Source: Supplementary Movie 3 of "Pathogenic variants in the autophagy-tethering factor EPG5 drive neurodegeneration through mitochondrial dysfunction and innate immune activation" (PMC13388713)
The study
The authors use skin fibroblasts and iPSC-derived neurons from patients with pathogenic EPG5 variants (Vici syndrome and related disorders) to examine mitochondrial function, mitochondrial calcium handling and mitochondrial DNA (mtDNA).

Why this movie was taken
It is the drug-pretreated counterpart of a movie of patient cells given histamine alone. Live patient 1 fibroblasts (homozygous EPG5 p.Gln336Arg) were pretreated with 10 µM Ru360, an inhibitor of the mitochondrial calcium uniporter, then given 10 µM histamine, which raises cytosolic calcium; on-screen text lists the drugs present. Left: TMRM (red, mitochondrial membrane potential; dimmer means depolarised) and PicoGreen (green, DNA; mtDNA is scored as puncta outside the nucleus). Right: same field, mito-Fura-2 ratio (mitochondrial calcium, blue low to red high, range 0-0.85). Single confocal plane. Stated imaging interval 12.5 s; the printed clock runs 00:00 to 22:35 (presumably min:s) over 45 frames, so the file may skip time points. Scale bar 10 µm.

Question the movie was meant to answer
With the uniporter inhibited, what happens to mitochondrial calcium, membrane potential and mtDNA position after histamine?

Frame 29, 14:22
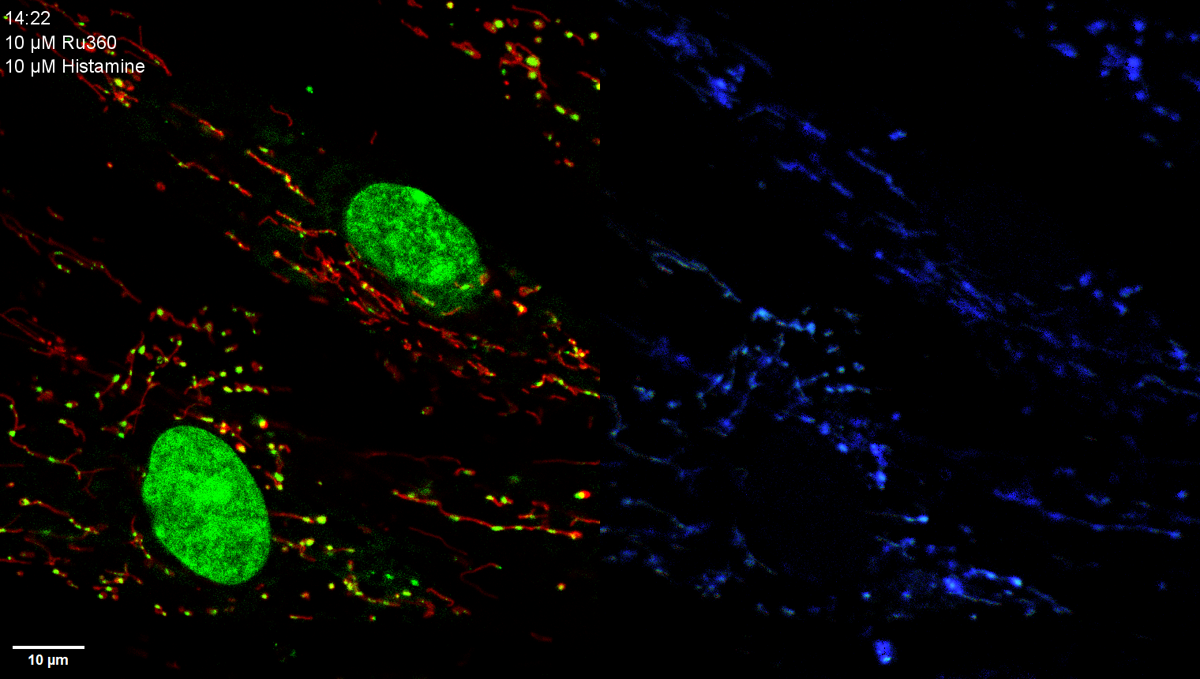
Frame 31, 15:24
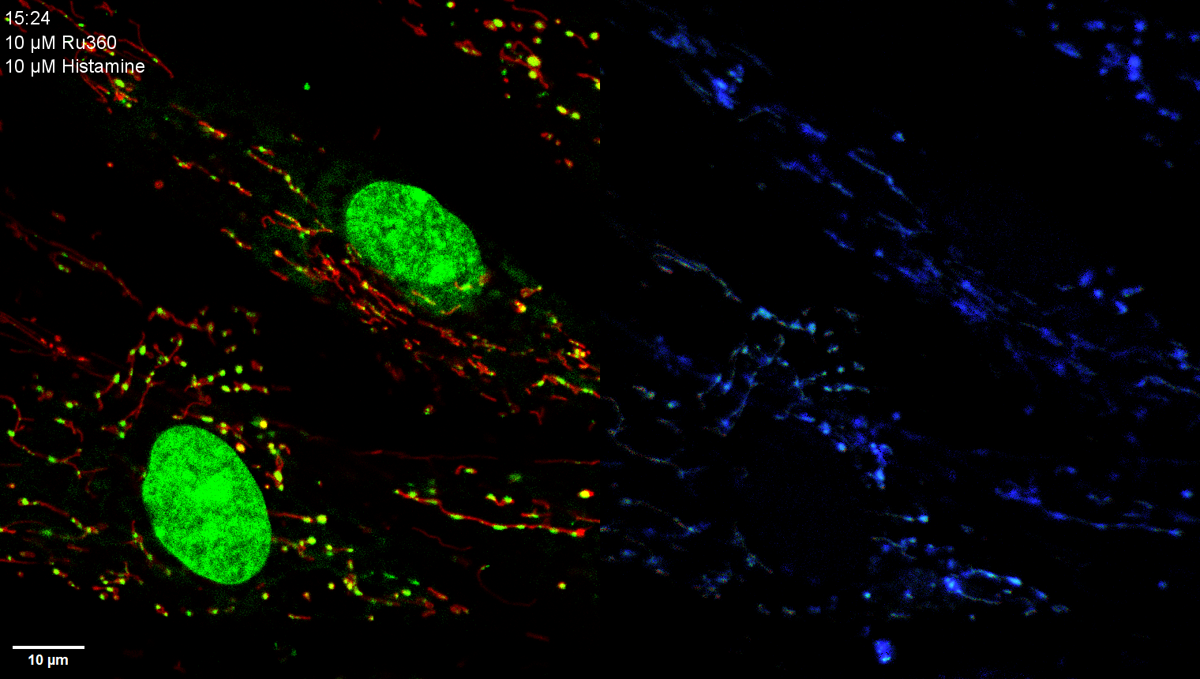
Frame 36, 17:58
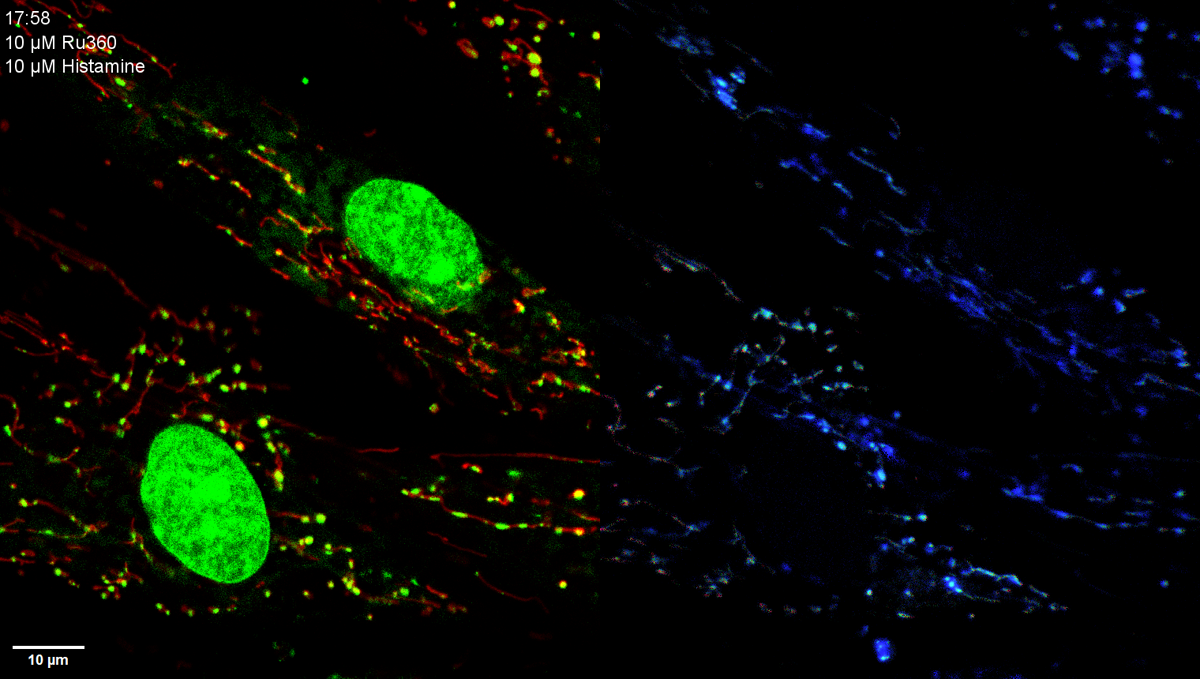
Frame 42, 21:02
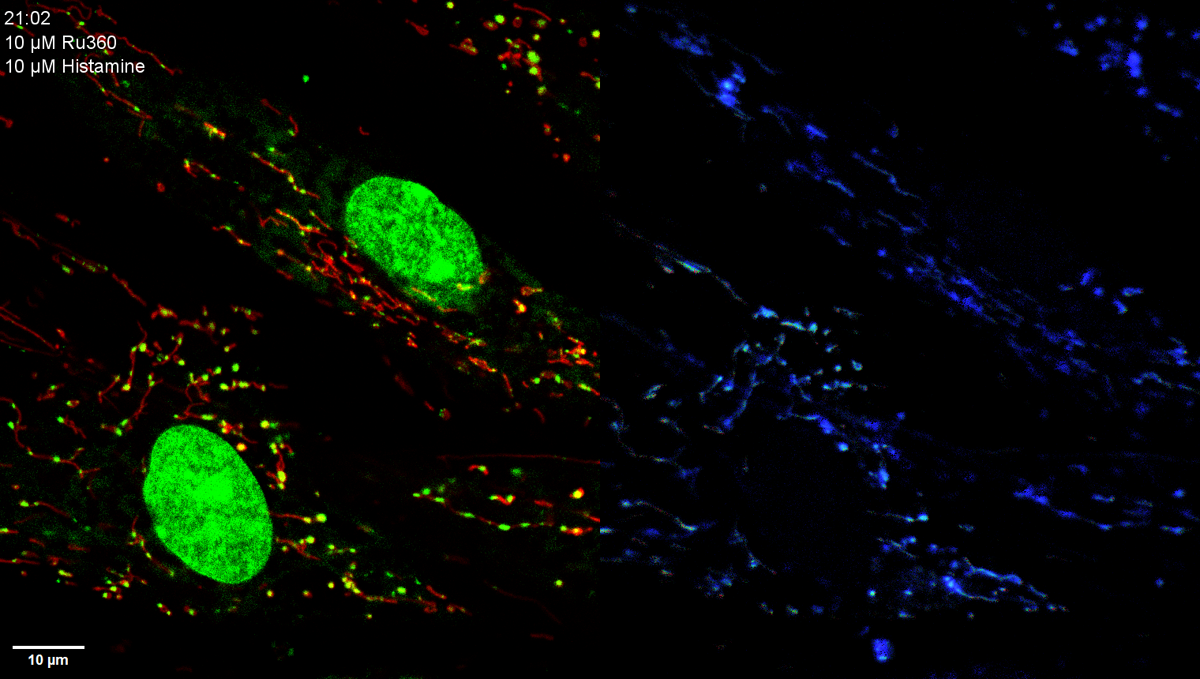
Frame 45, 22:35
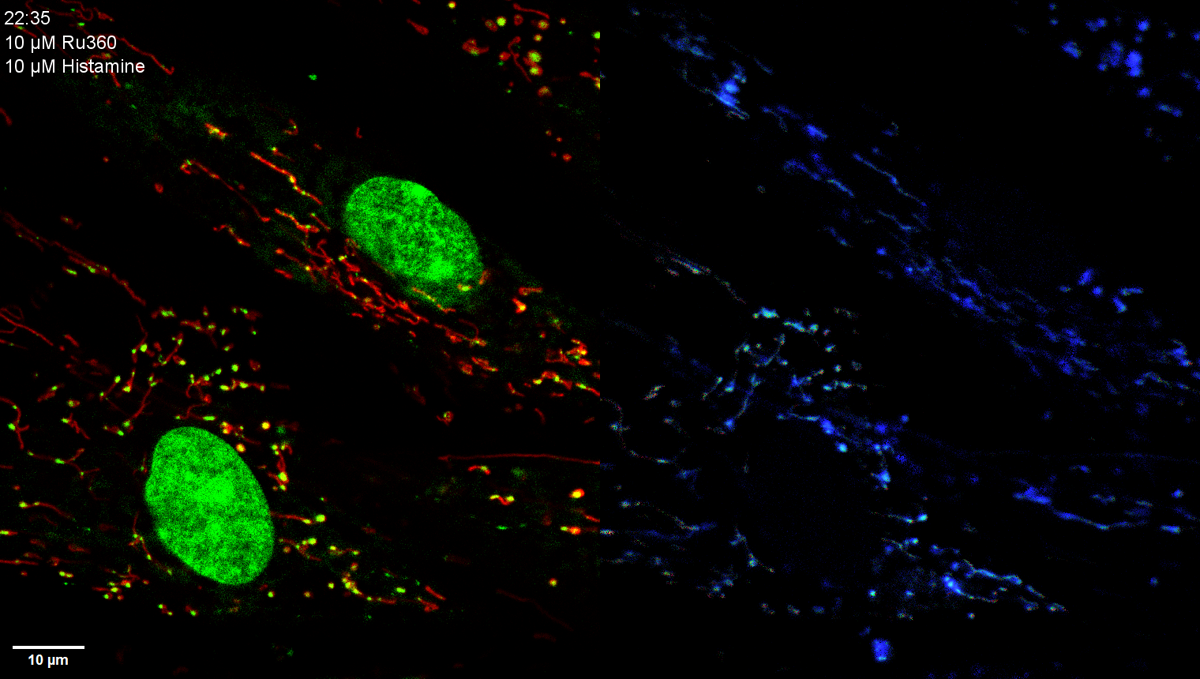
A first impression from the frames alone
One continuous mitochondrion loses its whole potential, and its row of nucleoids gives way to a spreading DNA-dye patch, at low matrix calcium. Seen: TMRM is roughly halved along the whole organelle at 21:02 while its beads of PicoGreen are still sharp. By 21:33 TMRM is gone and a diffuse PicoGreen patch, broader than the tubule, with a few small puncta replaces the beads. The patch has largely faded by 22:35. Mito-Fura-2 still marks the organelle at a low ratio, and adjacent short tubules stay polarised. Inference: a collapse limited to one electrical unit and not driven by calcium overload, followed either by mtDNA dispersal or by dye leaving. The background predicts uniporter-dependent damage, so a failure under Ru360 is not expected. A patch wider than the tubule could mean swelling, rupture, or dye diffusing into cytoplasm.

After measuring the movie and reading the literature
DNA dye drains from mitochondria that lose charge
In one movie of a patient cell, four of four mitochondria examined lost their electrical charge and then part or most of their DNA-dye signal; in the two that regained charge the dye came back, so fading spots probably show dye leaving more than DNA escaping.

A mitochondrion keeps positively charged dyes only while its inner membrane is charged. The question was whether one long mitochondrion, in a patient fibroblast with its calcium uniporter inhibited, lost its DNA or only its dyes. No potential-independent DNA label exists in these movies, so this cannot be settled directly for that organelle.

The event is real. Near the lower nucleus the tubule drops to half its TMRM uniformly along its length at 21:02 and has almost none at 21:33. Its neighbours stay charged, including the piece on its right that had been continuous with it. Its PicoGreen beads are nearly unchanged when TMRM has halved, then fade by 83%, while a faint green haze appears and disappears. Green also declines by 24% across the field, too little to explain this. mito-Fura-2 still fills the tubule, which neither widens nor shows a visible calcium rise.

Three other mitochondria in the same movie help. All four traced lose TMRM first and green afterwards. Two recovered, and in both the green returned. The clearest loses 91% of TMRM in one frame with its beads unchanged; a frame later TMRM is returning and PicoGreen is down 69%; bead brightness is then restored at the same positions, though summed green stays at 62-81%. DNA that had escaped should not refill the same beads. The fourth stays depolarised and keeps distinct beads to the end, with half its green lost. I infer, at about 0.8, that the target event is mainly dye exit. Its larger loss is unexplained, and one flicker in movie 2 shows no separable dye loss. During the two recoverable flickers mito-Fura-2 area and brightness rose briefly, so short swelling or an optical effect is possible there.

The trigger is untested. Individual mitochondria flicker in many cells, and light absorbed by TMRM can provoke it.

The paper calls PicoGreen potential-dependent but shows this condition only as averages and a crop elsewhere in the field. It counts as cytosolic the spots outside the TMRM perimeter. In this movie 168 of 209 TMRM-negative detections, many of them repeats, lie on mitochondria still visible by mito-Fura-2, against 6-20% for displaced positions. Some may be DNA held inside depolarised mitochondria; 41 are not on Fura and may be cytosolic. I did not test movie 2 this way. This is a caution about one assay in one movie; the fixed-cell images do not depend on it. TFAM with a potential-independent matrix or outer-membrane label would decide.

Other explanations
1. mtDNA dispersal or degradation in E1: fits the patch and E1's larger loss; against, E4 and E3 refill (2 of 2), residual puncta at bead positions, retained mito-Fura-2. Not directly excluded. About 0.15.
2. Rupture or swelling: in E1, width is 4.8-5.75 px with no increase. In the flickers, however, the Fura area rises (E4 288-330 to 416 px in frame 17; E3 213 to 272-283 px) and Fura mean brightens (E4 68 to 85; E3 46 to 62-64); this could be brief swelling or optical unquenching. As cause of E1's loss about 0.04.
3. Sustained high-conductance permeability transition: expected to release a small matrix dye and swell the organelle; neither seen in E1. Low-conductance opening is possible; no cyclosporin test. High-conductance form about 0.1.
4. Calcium overload: Ru360 present and no hue rise at E1's collapse. After E2's collapse hue drifts 230 to 219-220 deg by frames 35-38, but a polarised neighbouring cluster also reads 220 in frame 36. Brief rises between frames cannot be seen. About 0.07.
5. Focus drift or bleaching: some shared green decline (24% whole field), too small for E1's loss, and Fura persists. About 0.02 as main cause.
6. TMRM-PicoGreen quenching: may explain the 9% green rise in E4 frame 16, not the later fall.

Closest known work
Nearest: PMC4244163 (keyword passages opened): photo-induced, reversible, single-domain TMRM flickers in myotubes, reduced by cyclosporin A. Same: local reversible potential loss. Differs: no DNA dye, no uniporter block.
PMC6143240 (passages opened): SYBR Gold, a related cationic cyanine, stains nucleoids less when cells are loaded after FCCP. Same: dependence on potential. Differs: another dye, no time-resolved loss and refill.
PMC3228761 (passages opened): spontaneous single-mitochondrion depolarisation in astrocytes, neighbours unaffected; no DNA dye.
PMC3587568 (passages opened): spontaneous TMRM fluctuations in individual neuronal mitochondria; no DNA dye in the passages read.
PMC6120664 (abstract only): real mtDNA release through inner-membrane permeabilisation after BAX/BAK activation; a different process.
Left as new: PicoGreen leaving and refilling nucleoids about one frame behind a single-mitochondrion flicker, and what that implies for a TMRM-perimeter count.

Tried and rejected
Focus drift, bleaching, repeated frames: no near-identical consecutive frames; shared green decline of 24% noted but too small. Swelling of E1 and a calcium rise at its collapse: not found. Automatic loss detector: found E1, E2, E4 and the recoveries of E3 and E4 in the main movie, but also many small hits that may be motion, and two further hits over 100 px (frames 32 and 36) that I did not inspect, so the 4 traced events are not a full census. On movies 1 and 2 it gave mostly small hits at lower resolution, so rates are not compared. Movie 1 candidate rejected. Only five frames precede histamine, so a link to histamine cannot be tested.

